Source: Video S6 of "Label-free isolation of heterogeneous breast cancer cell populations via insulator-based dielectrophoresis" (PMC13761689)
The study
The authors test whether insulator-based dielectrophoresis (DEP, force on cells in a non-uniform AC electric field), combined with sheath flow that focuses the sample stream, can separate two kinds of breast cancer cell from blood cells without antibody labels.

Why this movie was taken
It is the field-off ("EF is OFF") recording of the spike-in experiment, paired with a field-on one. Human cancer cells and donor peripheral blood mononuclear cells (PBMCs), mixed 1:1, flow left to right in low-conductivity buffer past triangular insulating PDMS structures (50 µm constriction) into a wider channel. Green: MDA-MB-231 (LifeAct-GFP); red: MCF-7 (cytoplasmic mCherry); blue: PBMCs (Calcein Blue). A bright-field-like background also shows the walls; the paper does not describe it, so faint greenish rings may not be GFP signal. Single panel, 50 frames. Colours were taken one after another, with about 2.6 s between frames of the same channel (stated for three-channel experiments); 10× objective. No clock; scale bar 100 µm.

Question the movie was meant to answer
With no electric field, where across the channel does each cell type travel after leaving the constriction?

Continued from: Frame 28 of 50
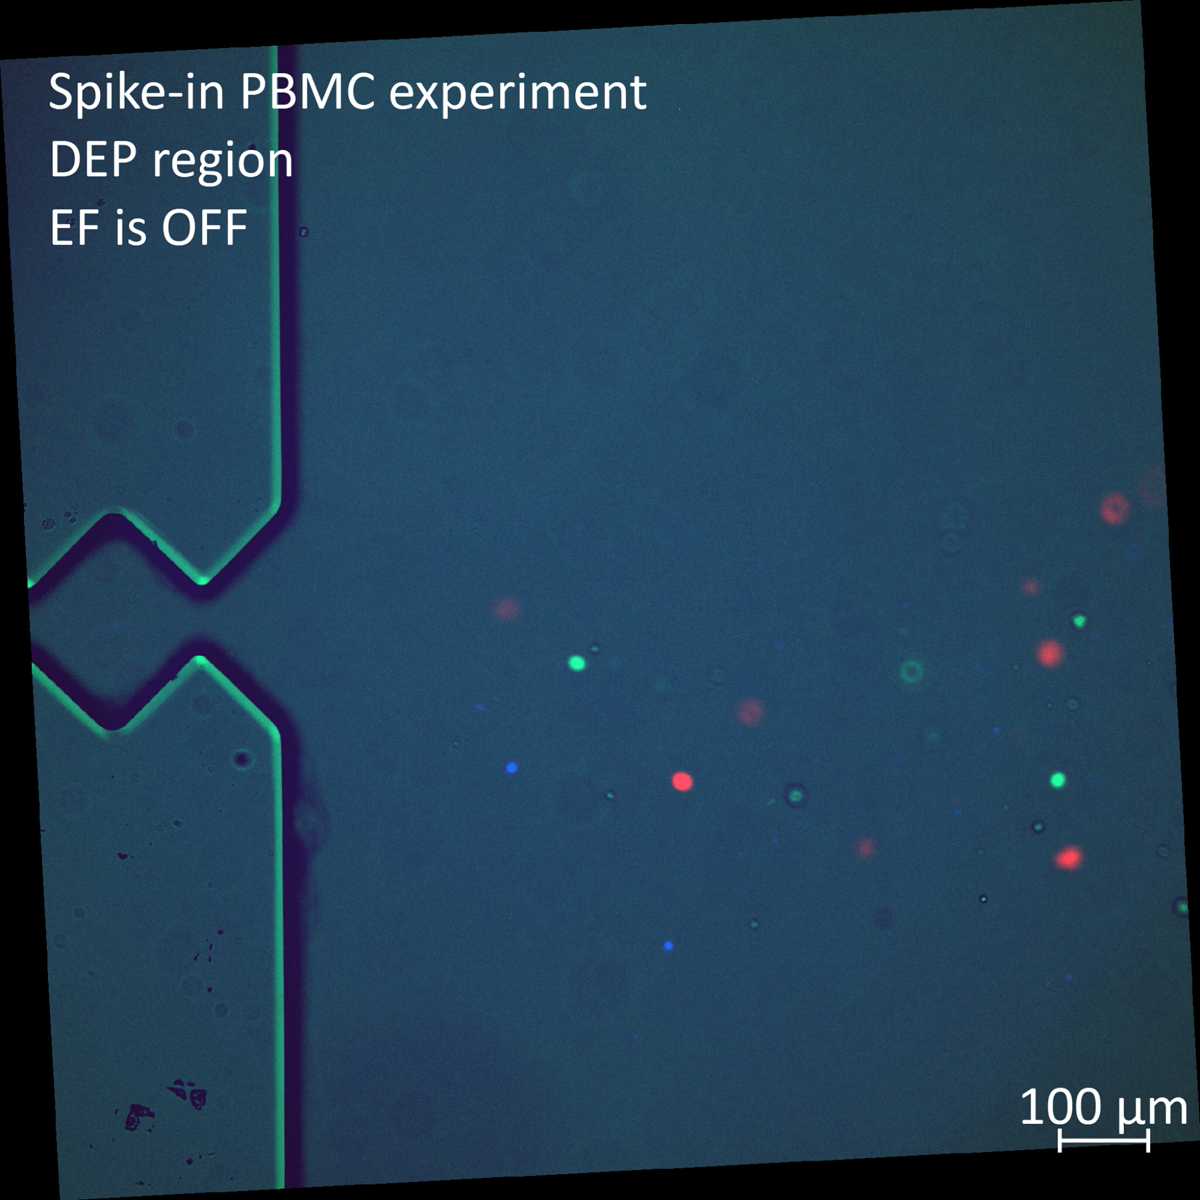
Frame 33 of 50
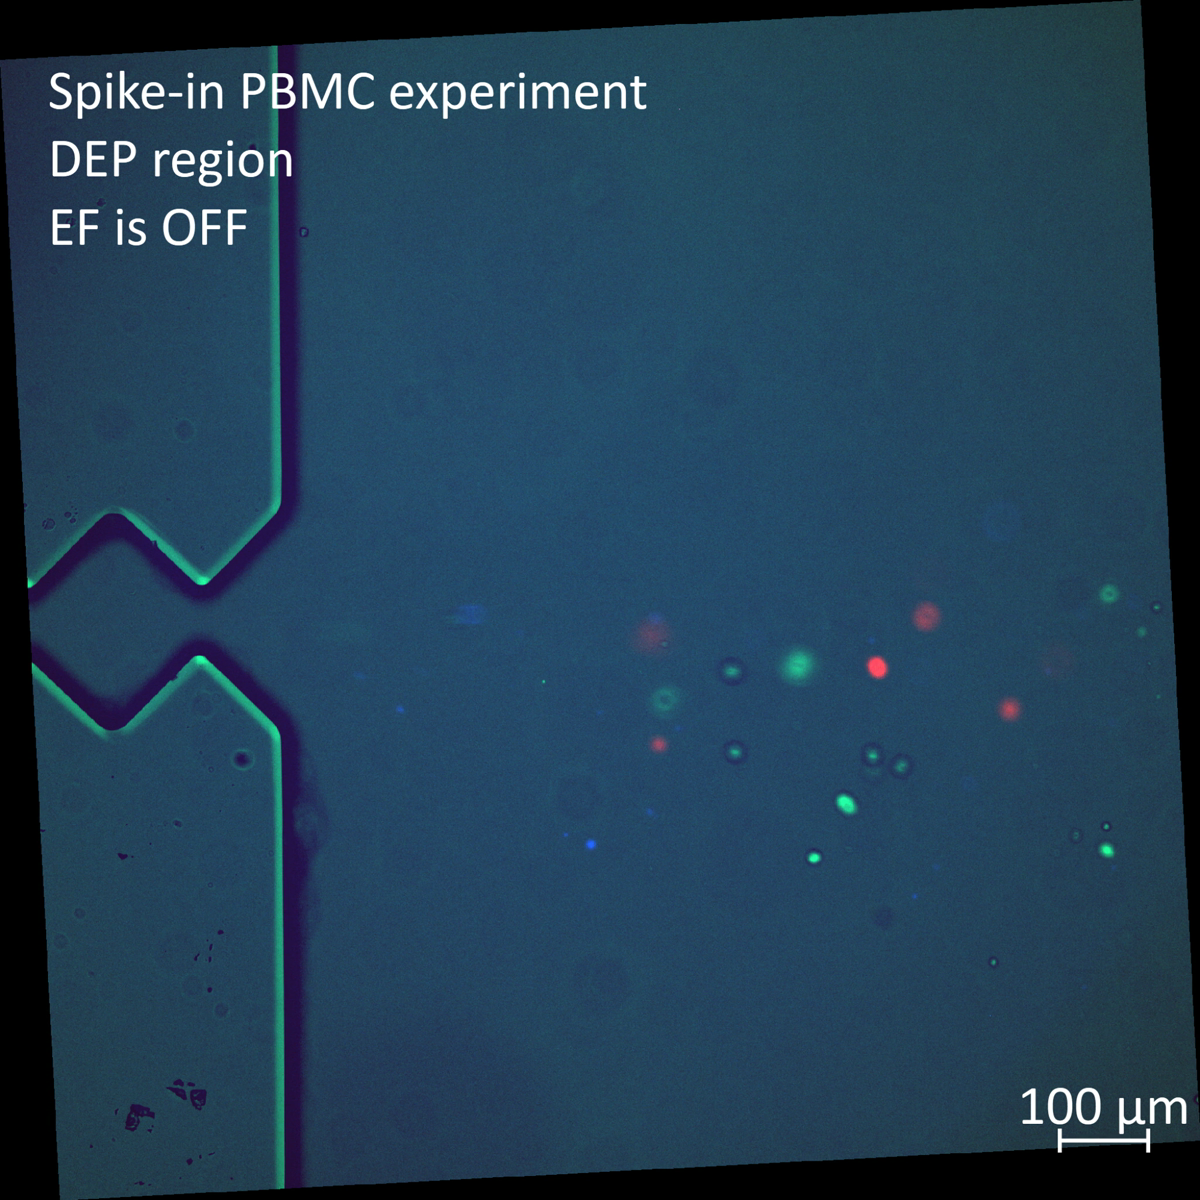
With the field off, flow still carries both cancer lines along overlapping paths through several turnovers. The MCF-7-rich set gave way to sparse mCherry signals, then mainly LifeAct-GFP MDA-MB-231 cells, and now a mixed set. The outer bright MDA-MB-231 cells currently lie about 210–270 µm off-axis on the usual side, and most MCF-7 within 145 µm, but an MCF-7 travelled about 310 µm off-axis midway, so this is not stable sorting.

Just before the current set, one GFP cell made a streak about 90 µm long in the pocket before the last constriction, another beyond the gap was only slightly elongated, and those downstream were round: the clearest support yet for slowing after the expansion. Probable PBMCs remain spread, from a Calcein Blue smear on the axis to a spot 255 µm off it and a faint ring about 110 µm across.

Many dim ringed cells passed as pairs or triplets, probably small aggregates. The rims appear with the GFP exposure and never around an mCherry signal, so MCF-7 cells and PBMCs caught at that moment would look unlabelled here; lack of colour does not mean weak staining.

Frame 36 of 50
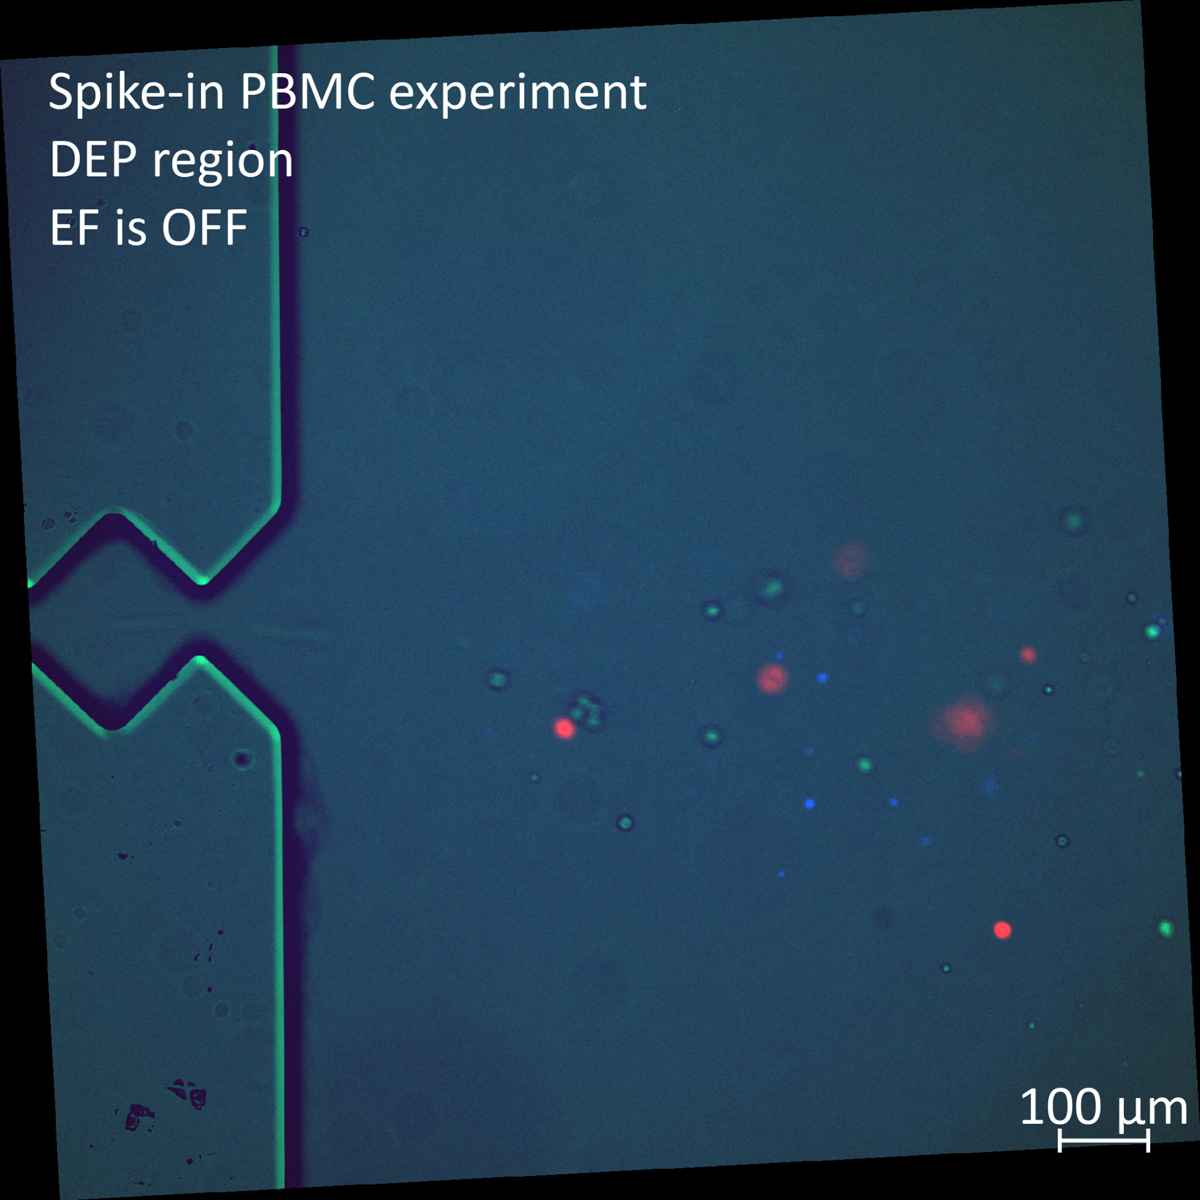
With no field, flow now puts both cancer lines on the same outer path, so an outer position is not reserved for MDA-MB-231. One bright mCherry MCF-7 and one LifeAct-GFP MDA-MB-231 each lie about 350 µm off-axis, matching the farthest MCF-7 I have noted. Other MCF-7 cells reach about 65 µm across the axis. Calcein Blue spots, probably PBMCs, run about 40–290 µm off-axis among them.

Aggregation goes beyond the pairs and triplets I described. Just before the current set, about five dim ringed cells passed as one clump roughly 65 µm long, with a bright GFP cell at its edge; a four-cell clump now sits beside an MCF-7. Close packing makes adhesion likely within each clump. Similar rimmed, GFP-negative clumps pass in the companion field-off recording without PBMCs, so these are probably MCF-7 seen in another colour's exposure, though PBMCs or dim MDA-MB-231 cells could join. Whether the bright cells are attached is unclear, especially the MCF-7, recorded at a different moment. With the field on, such clumps would feel larger DEP forces than single cells and could carry mixed types together.

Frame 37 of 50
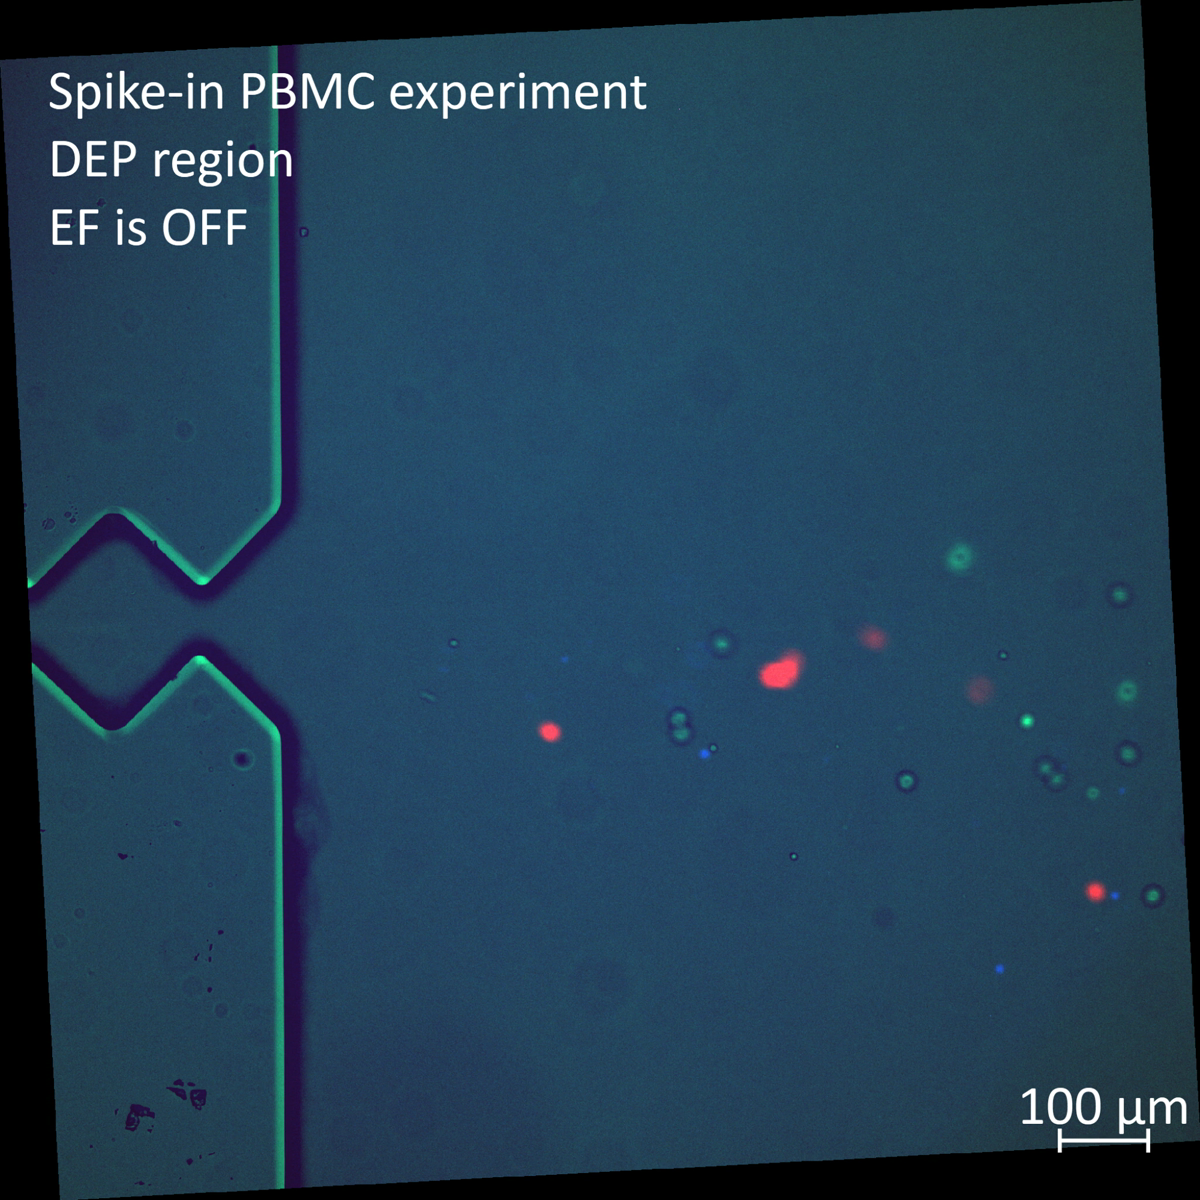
With the field off, flow again replaces the whole set without sorting it. mCherry MCF-7 cells lie from about 20 to 310 µm off-axis on the usual side, and the only compact, bright LifeAct-GFP MDA-MB-231 cell falls within that range at about 115 µm. One MCF-7 group, roughly 50 µm long, has a bright lobe and a dimmer, blurrier one. Both lobes appear in one channel, so this is probably an adherent clump lying across depths, although overlap remains possible.

Compact Calcein Blue spots, probably PBMCs, lie about 155, 315 and 395 µm off-axis. The middle one sits beside the outermost MCF-7, so a shared path is likelier than attachment.

Dim ringed pairs pass again. Because the rims belong to the GFP exposure, a well-labelled MCF-7 cell or PBMC can appear as an unlabelled ring there and as a coloured spot elsewhere, so a ring without GFP cannot be assigned to a type.

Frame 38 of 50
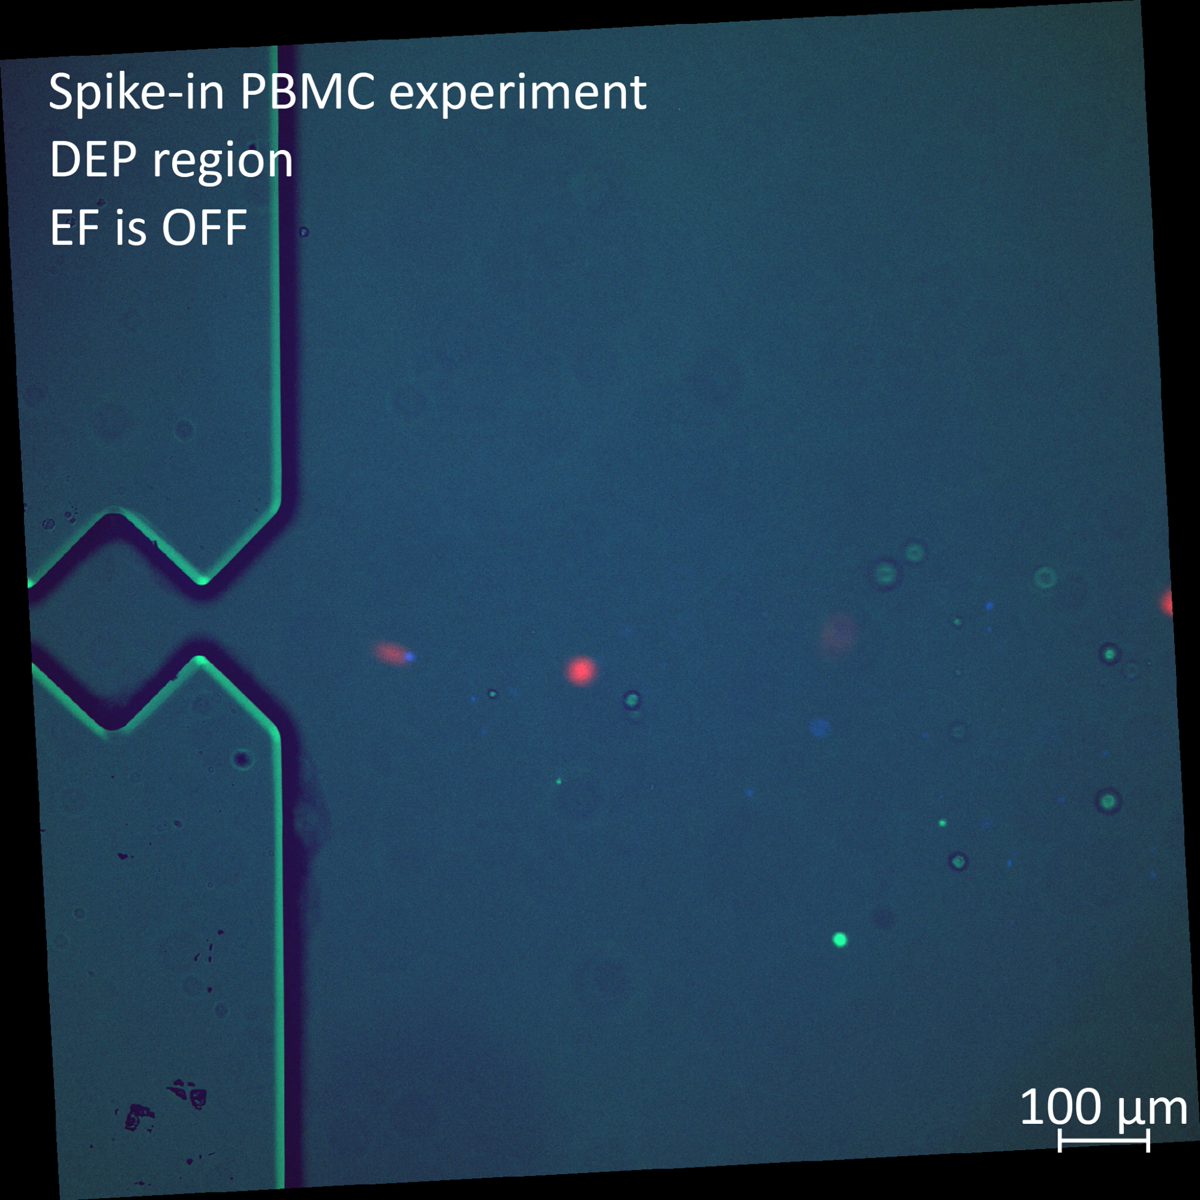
With the field off, flow replaces the set again, and one MCF-7 cell shows the fanning in progress. About 200 µm beyond the gap and 35 µm off-axis, its mCherry signal is a streak about 40 µm long, tilted away from the axis toward the usual side. Another MCF-7 some 200 µm farther downstream is nearly round, so slowing after the expansion now has support within the mCherry channel too, although a doublet could also look elongated.

A Calcein Blue spot, probably a PBMC, sits at the streak's leading end but is compact. The two were probably recorded as they passed at different moments; the spot may be rounder because of a shorter exposure or slower flow at its depth.

MCF-7 cells lie from about 20 µm across the axis to 55 µm off it, while the one bright LifeAct-GFP MDA-MB-231 cell is about 360 µm off-axis. Since both lines recently shared that outer path, one cell is not evidence of sorting. Two tiny GFP specks are probably fragments.

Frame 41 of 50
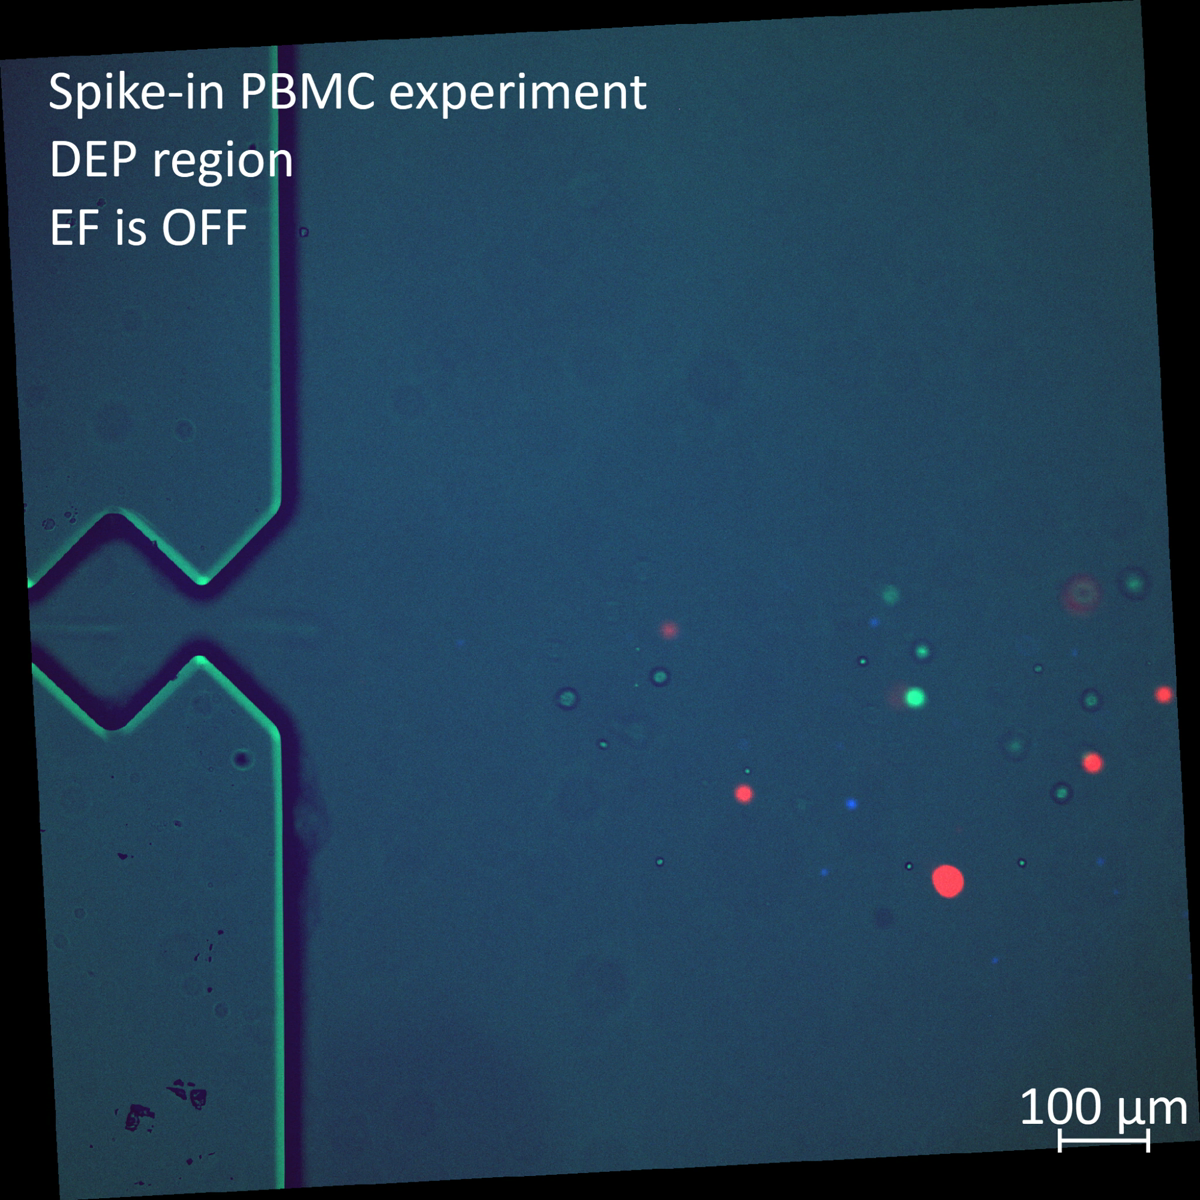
With no field, flow alone now takes MCF-7 as far out as any MDA-MB-231 I have noted. After three turnovers, the lone outer MDA-MB-231 cell has no sorting significance: one bright mCherry MCF-7 passed about 390 µm off-axis early in the interval. In the current set, MCF-7 signals range from a defocused ring about 30 µm across the axis to 290 µm on the usual side, enclosing the bright LifeAct-GFP cell at about 85 µm.

The MCF-7 body at 290 µm is about 35 µm wide, nearly twice its neighbours. It is probably a compact clump or a giant cell, though saturation may enlarge it. If that size is real, the 50 µm gap would hold its centre within about 8 µm of the midline. Its outer path therefore weakens my view that close passage to the wall explains large offsets; asymmetric sheath flow after the gap probably matters more.

Compact Calcein Blue spots, probably PBMCs, run from the axis to about 375 µm.

